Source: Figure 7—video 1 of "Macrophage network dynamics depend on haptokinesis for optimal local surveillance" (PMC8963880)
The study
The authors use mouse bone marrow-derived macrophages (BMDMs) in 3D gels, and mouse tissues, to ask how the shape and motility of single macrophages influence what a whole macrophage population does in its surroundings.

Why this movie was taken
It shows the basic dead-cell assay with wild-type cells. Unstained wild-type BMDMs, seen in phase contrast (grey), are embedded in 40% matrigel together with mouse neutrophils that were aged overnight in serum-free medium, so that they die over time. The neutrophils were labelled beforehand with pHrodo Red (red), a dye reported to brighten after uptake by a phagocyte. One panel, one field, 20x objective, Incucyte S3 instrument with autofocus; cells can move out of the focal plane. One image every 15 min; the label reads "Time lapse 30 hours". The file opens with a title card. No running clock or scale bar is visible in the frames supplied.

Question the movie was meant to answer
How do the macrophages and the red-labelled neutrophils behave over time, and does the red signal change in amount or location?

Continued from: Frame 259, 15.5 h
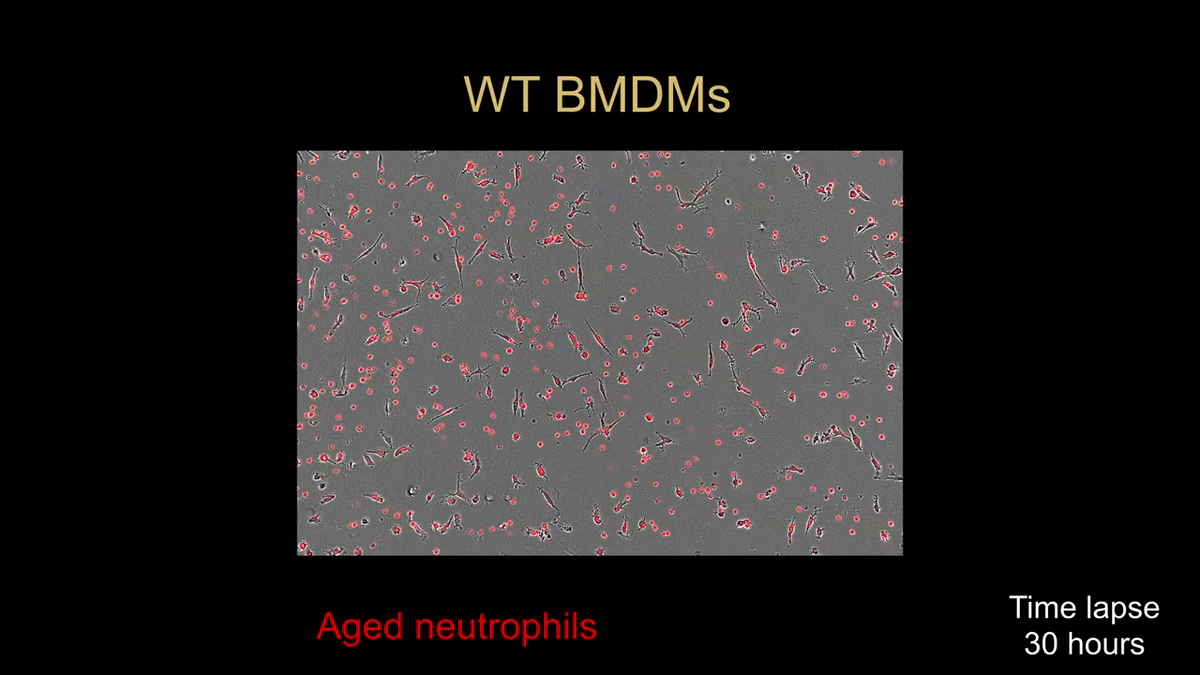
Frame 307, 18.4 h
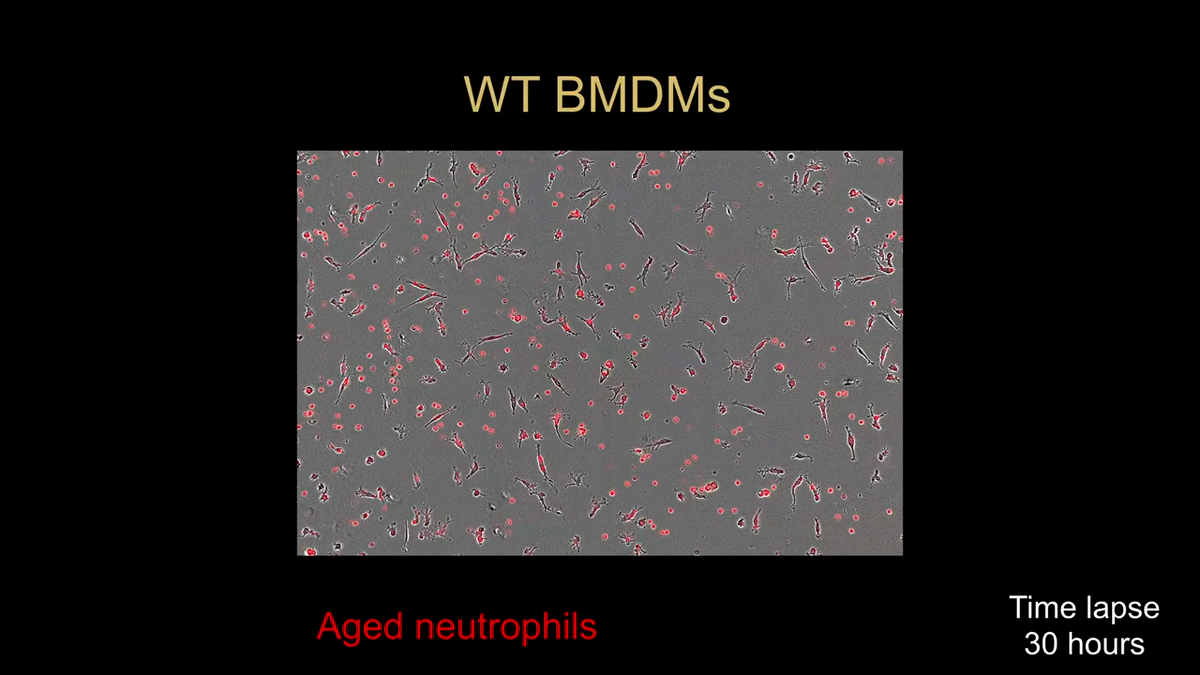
The macrophages now show engulfment directly. The long cell whose forked process rested on the bright, fed macrophage has had a corpse at its flank for more than two hours. A dark-rimmed cup then appears around that corpse in one image; in the next the corpse lies within the cell's outline, and its pHrodo afterwards shifts along the cell with it. Uptake therefore takes about 15–30 min once begun, after a much longer wait beside the target, so recognition or chance contact, rather than closure of the cup, probably sets the pace. The long cell later withdraws, leaving the fed macrophage behind. Lower in the field, a small macrophage wraps a crescent around one of a column of corpses and rounds into a bright, lobed body within half an hour.

The long bipolar macrophage seen earlier becomes a crawler: its pHrodo-rich body advances for two to three hours, changing direction, while a long, curved tail trails behind. It then nearly stops as the tail shortens, probably because rear integrin attachments release slowly before myosin II retracts the tail.

Stationary neutrophils fall from about 240 to 170, while the crowded file survives with little further dimming. Several macrophages touch in short chains, probably transient encounters rather than a stable network.

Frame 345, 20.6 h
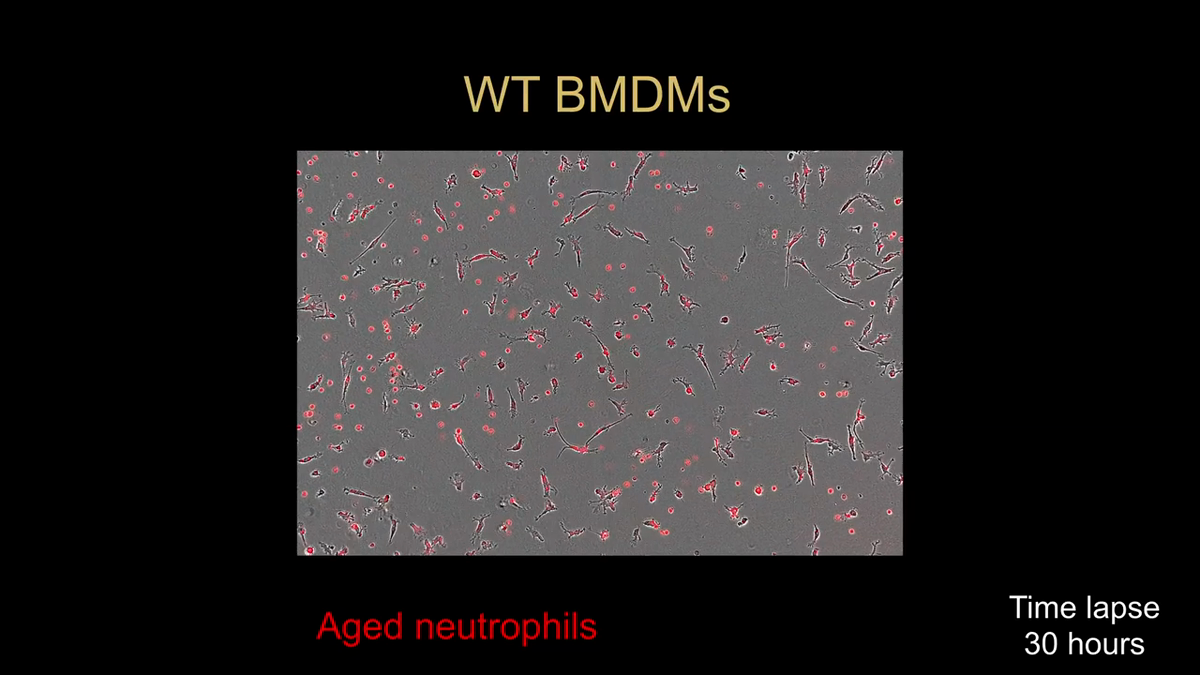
The macrophages keep foraging, and one loaded cell shows how protrusions both feed and steer it. Early on, a short process from the cell with the curved tail touches a corpse, which is gone in the next image. The cell then draws out a long process on its former tail side while its pHrodo-rich body nearly holds its place for over an hour. The body next slides several neutrophil widths along that process, probably because new integrin grip lets actomyosin pull it forward, so the former rear becomes the front. Its new leading tip then touches another corpse for about half an hour, after which the corpse's bright signal collapses to a faint residue. That fits uptake or breakage at the tip, several neutrophil widths from the cell body.

The neighbour it ends up touching is the small macrophage that wrapped a corpse in the column; it has left as a bright, loaded spindle, so two cells shared this group.

The chains noted earlier rearrange and partly separate, supporting transient contact. A long spindle with little pHrodo stays anchored throughout, so immobility does not require a heavy meal. Stationary neutrophils fall from about 170 to 125, yet part of the crowded file remains despite macrophages beside it.

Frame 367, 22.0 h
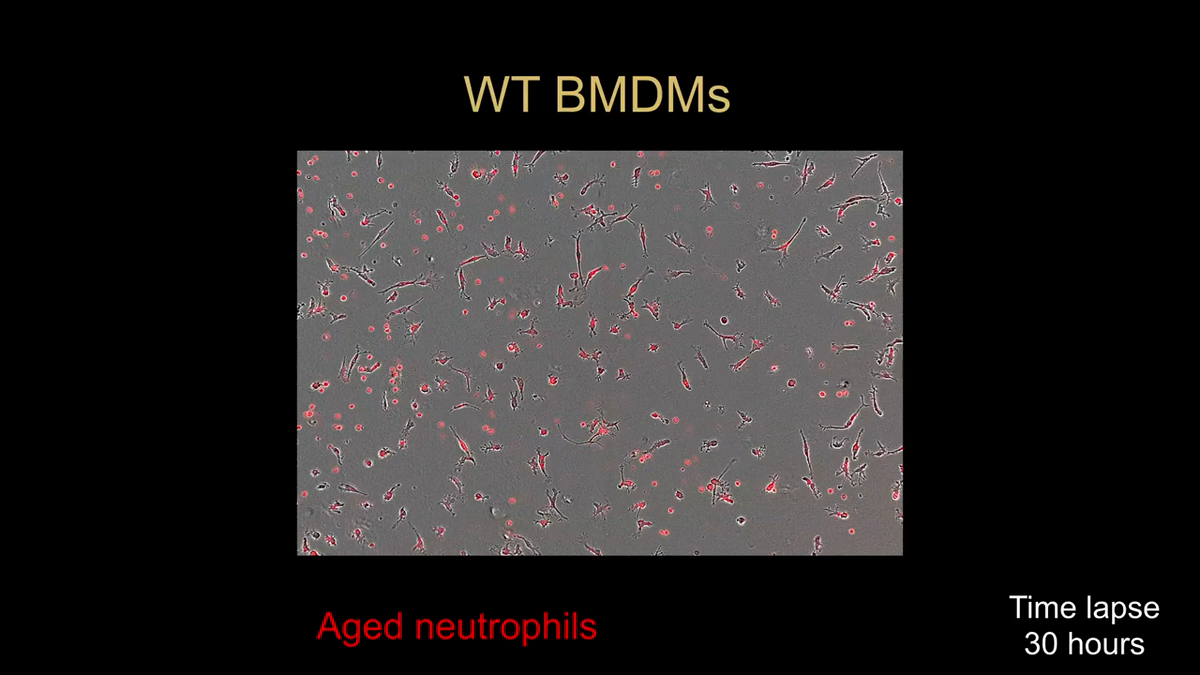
The macrophages keep probing the gel, and a second cell supports process-led movement. In the sparse region, a loaded macrophage holds its body in place for about 45 min while a thin process sweeps below a pair of neutrophils. Its body then shifts along that process within one 15 min step, leaving a thin arm behind. Integrin grip at the new front probably let actomyosin pull the body along. The pair stays separate, but the cell passes about one neutrophil width away, so contact, and therefore a refusal, is not seen.

Lower in the field, the arm that seemed to extend from the opposite side of the curved-tail cell is the neighbouring loaded macrophage: it draws out along the same line, then detaches and moves off. The cell left behind keeps its pHrodo-rich body, branches and long curved tail.

Near that tail, a small loaded macrophage that had been crawling pulls in its processes and rounds up into a compact, pHrodo-positive sphere with a bright rim. It now resembles a large corpse, so round shape alone does not identify a neutrophil. Stationary neutrophils fall from about 125 to 105, and the crowded file persists, so clearance is gradual.

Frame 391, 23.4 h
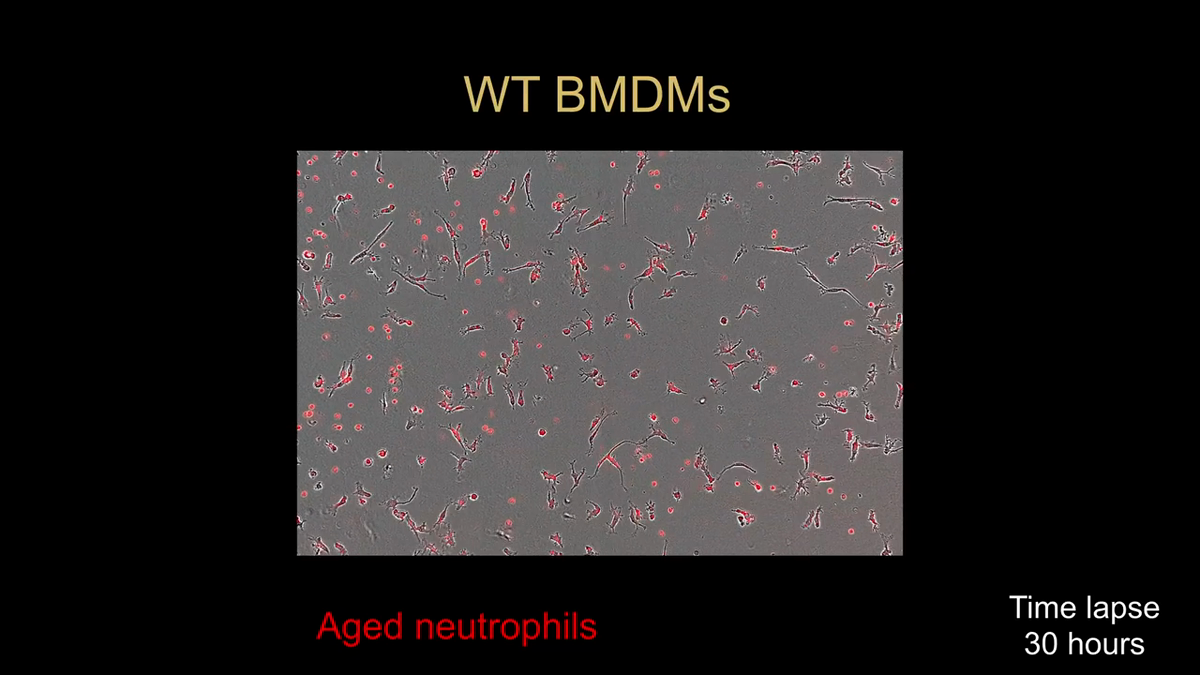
The macrophages keep remodelling while they slowly deplete the corpses. In the lower field, the loaded cell with the curved tail loses it gradually, over about an hour, as its pHrodo-rich body moves a few neutrophil widths away. It becomes star-shaped, then over the next hour grows long curved arms in new directions while its body drifts only slightly. Its front therefore seems to be re-chosen repeatedly: adhesions probably release, actomyosin retracts the old process, and actin polymerisation drives new ones, with none yet gaining enough grip to pull the body far.

In the sparse region, the macrophage near the two neutrophils moves away and back, and lies stretched beside them, yet both remain separate. A gap of about one neutrophil width is still visible, so the simplest explanation is that it does not touch them; different depth or weak eat-me signals remain possible.

Other isolated corpses and much of the crowded file also persist, but stationary neutrophils still fall from about 105 to 85 over two hours of imaging. Elsewhere, several loaded macrophages converge into a touching cluster while other groups disperse, again fitting transient contacts.

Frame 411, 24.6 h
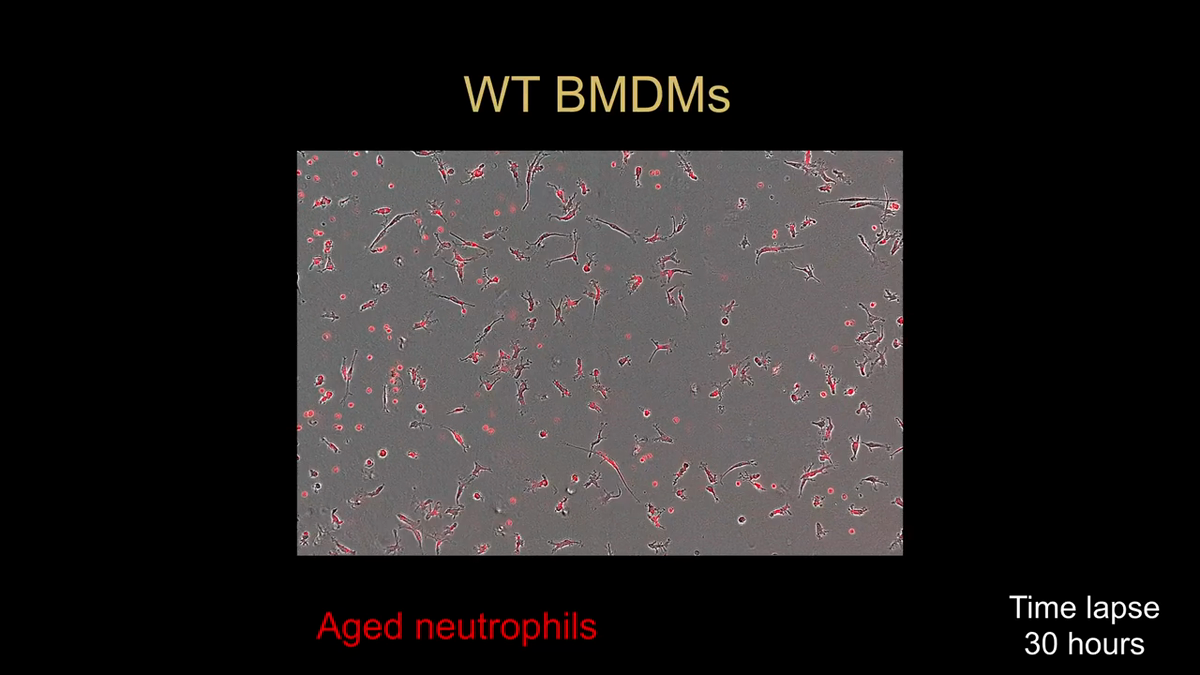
The macrophages now clear a touching pair of corpses in the sparse region, and two cells share it. The pair had lain beside a third neutrophil since early in the recording. One macrophage reaches up with several arms while another comes from the opposite side. Over about 45 min the second wraps one corpse and carries it off as a round, very bright body, and the first draws the other corpse into its arms. The fed cell later elongates again with its cargo inside. The third neutrophil, only about two widths away, is left. Old corpses are thus still edible, and being eaten depends on which cell makes contact.

A different pair in the sparse region persists beside its stretched macrophage, still across a narrow gap, so lack of contact remains the simplest reason.

In the lower field, the loaded star-shaped cell resolves its competing arms: the curved ones retract over about 45 min, and over the next hour it becomes one long bipolar line with its pHrodo-rich body near its starting place. Probably tension from both ends balances, so polarity alone has not produced movement. Near the middle, several macrophages stay in a touching cluster for an hour or more with no large corpse group there, so contact need not reflect shared feeding.

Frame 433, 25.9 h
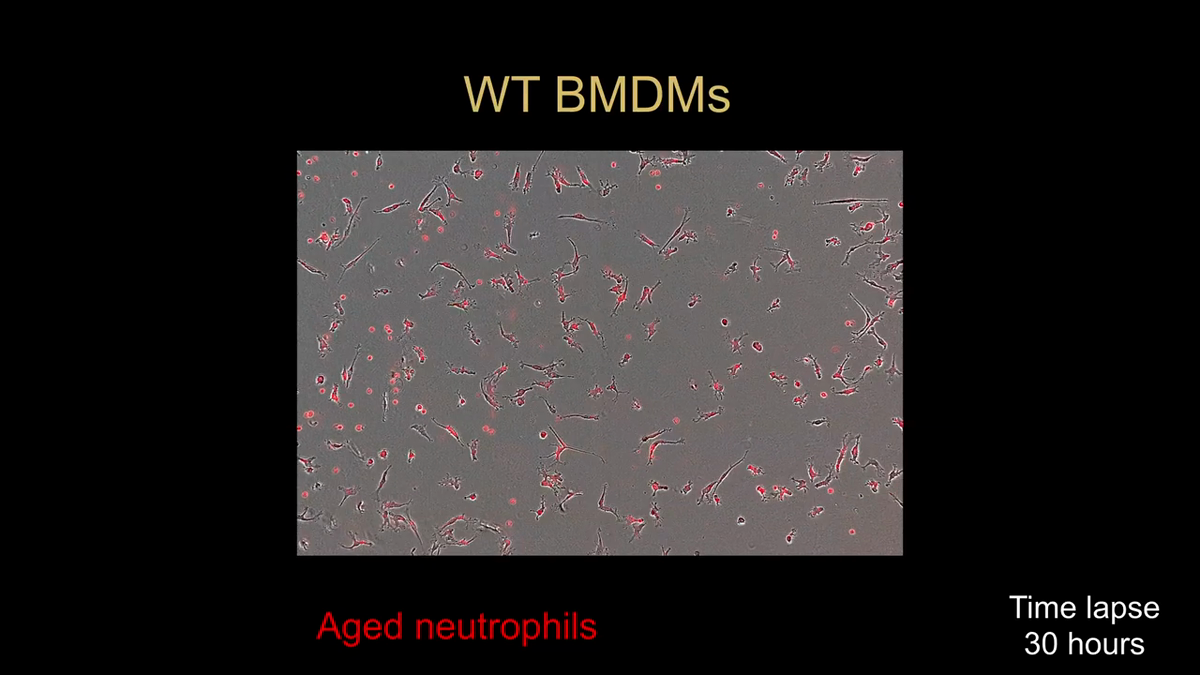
The loaded macrophage in the lower field now turns its polarity into movement. Its long trailing arm thins and withdraws over about an hour while the pHrodo-rich body shifts some five neutrophil widths toward the opposite end. The body then stalls for about half an hour as a new thin process appears on the side just vacated. The balance of tension suggested earlier was therefore only temporary: adhesions at one end probably released first, letting actomyosin pull the cell forward before actin growth began a new contest between arms. Cargo moving with the body further supports internalised corpses.

The touching central group loosens over about an hour into longer spindles, some still meeting end to end. A very long line in the crowded region separates into two spindles that had been joined end to end by a thin strand, probably aligned neighbours rather than one dividing cell.

Clearance continues in the background: stationary neutrophils fall from about 74 to 54 in under two hours of imaging, a quarter of those left. The pair in the sparse region is among the survivors and outlasts its stretched macrophage neighbour, which has changed shape or left; much of the crowded file also persists, so vigorous migration does not guarantee uptake.

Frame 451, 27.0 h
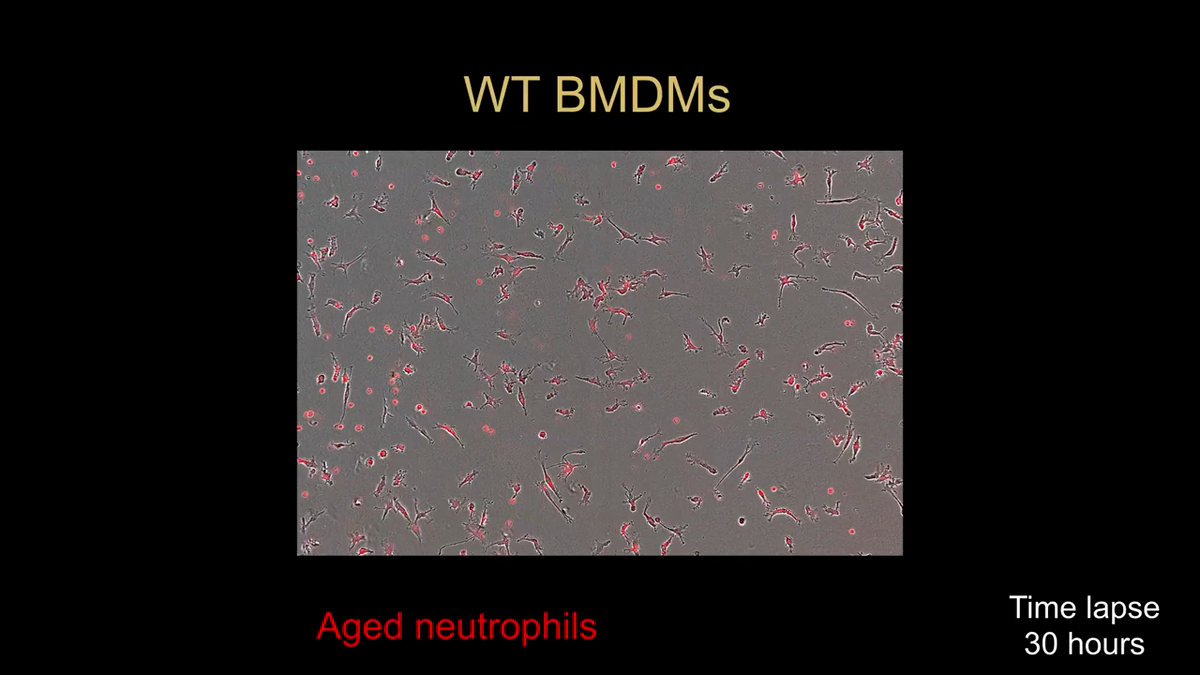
The macrophages keep switching between probing, contact and retraction, and contact does not always end in a meal. In the sparse region, a star-shaped cell below the surviving neutrophil pair extends arms that form an L shape. Meanwhile a smaller macrophage hooks a thin process onto the lower corpse of that pair and withdraws without taking it. This is the first visible touch on the pair, so lack of contact no longer explains its survival alone; weak recognition or too brief a grip becomes more plausible.

In the lower field, an upright macrophage extends until its tip meets the sphere that formed when a small loaded macrophage rounded up. It stays there for about 15–30 min and then shortens away. Meeting another macrophage would explain why no engulfment follows. The loaded curved-arm cell keeps its arm for about an hour before drawing it in.

The loosened central group gathers again into a tight, pHrodo-rich cluster, while three macrophages meet end to end above it and then rearrange. Contacts thus recur without settling into a network. Stationary neutrophils fall from about 54 to 45, with the sparse pair and much of the crowded file among those left.

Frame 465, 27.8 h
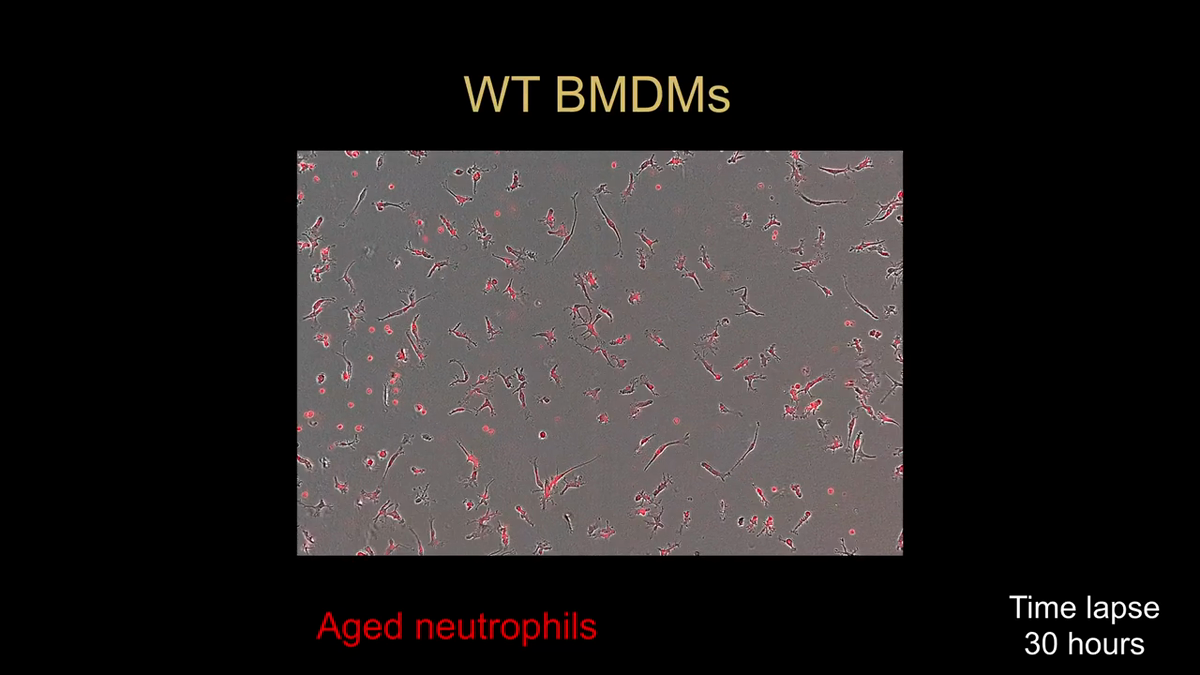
A macrophage in the sparse region now eats the lone neutrophil left where two others had been taken. It comes from below and extends several arms, one of which touches the corpse. In the next image the corpse sits in a cup at the arm's base, and 15 min later it is inside a swollen, very bright cell body that then moves off. The corpse had lain there since the recording began and stayed bright, so even a day-old target can still be recognised, and engulfment itself takes about half an hour.

In the lower field, three macrophages converge. An upright spindle, a second spindle with a long lower arm, and the loaded former curved-arm cell stay separate for about an hour, then their bases meet in a V; the lower arm is lost within one 15 min step. Adhesion release and actomyosin retraction could explain that. Fusion is not resolved, and simple contact is more likely.

In the crowded region, a thin spindle slides past a fixed, pHrodo-rich round body, from below it to above. The bright body is therefore not the moving cell's own cargo. The central cluster loosens into a branched chain, again transient. About 40 stationary neutrophils remain, including the crowded file and the other sparse pair.

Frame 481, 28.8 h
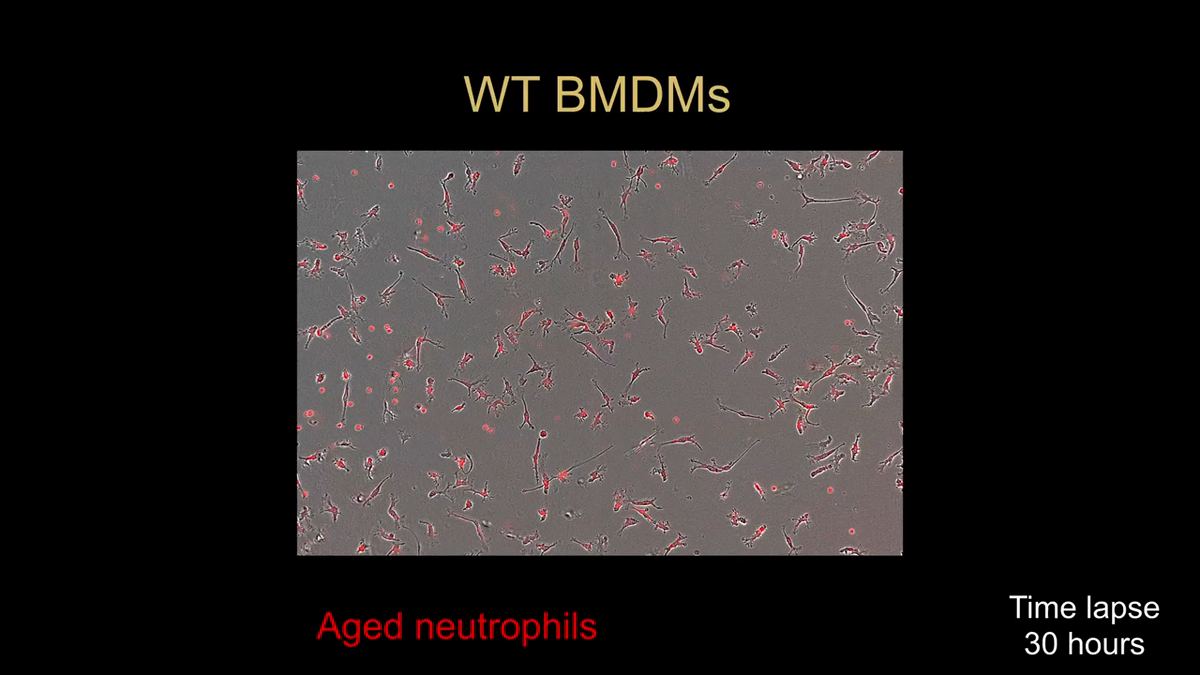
The lower-field macrophages separate again, and one renews contact with a fellow macrophage. The upright cell of the V leaves the shared base and extends as an independent spindle. Within about half an hour its tip touches the pHrodo-positive sphere that an upright macrophage had touched earlier. The sphere is not a lone corpse: it formed when a small loaded macrophage withdrew its processes and rounded up. The touch is therefore probably macrophage meeting macrophage, by actin-driven extension and integrin grip on the gel, and need not lead to engulfment. The other members of the V come apart as one long, branched, loaded cell and one short bright body, which argues against fusion.

Beside the crowded corpses, the thin spindle slides back down past the fixed, pHrodo-rich round body and lengthens below it. Shuttling along the same line suggests an existing track or lasting adhesions, though this is a guess. Its path passes close to several neutrophils without taking them. About 40 stationary neutrophils remain, hardly fewer than an hour earlier, so with most reachable targets gone few meals are now seen.

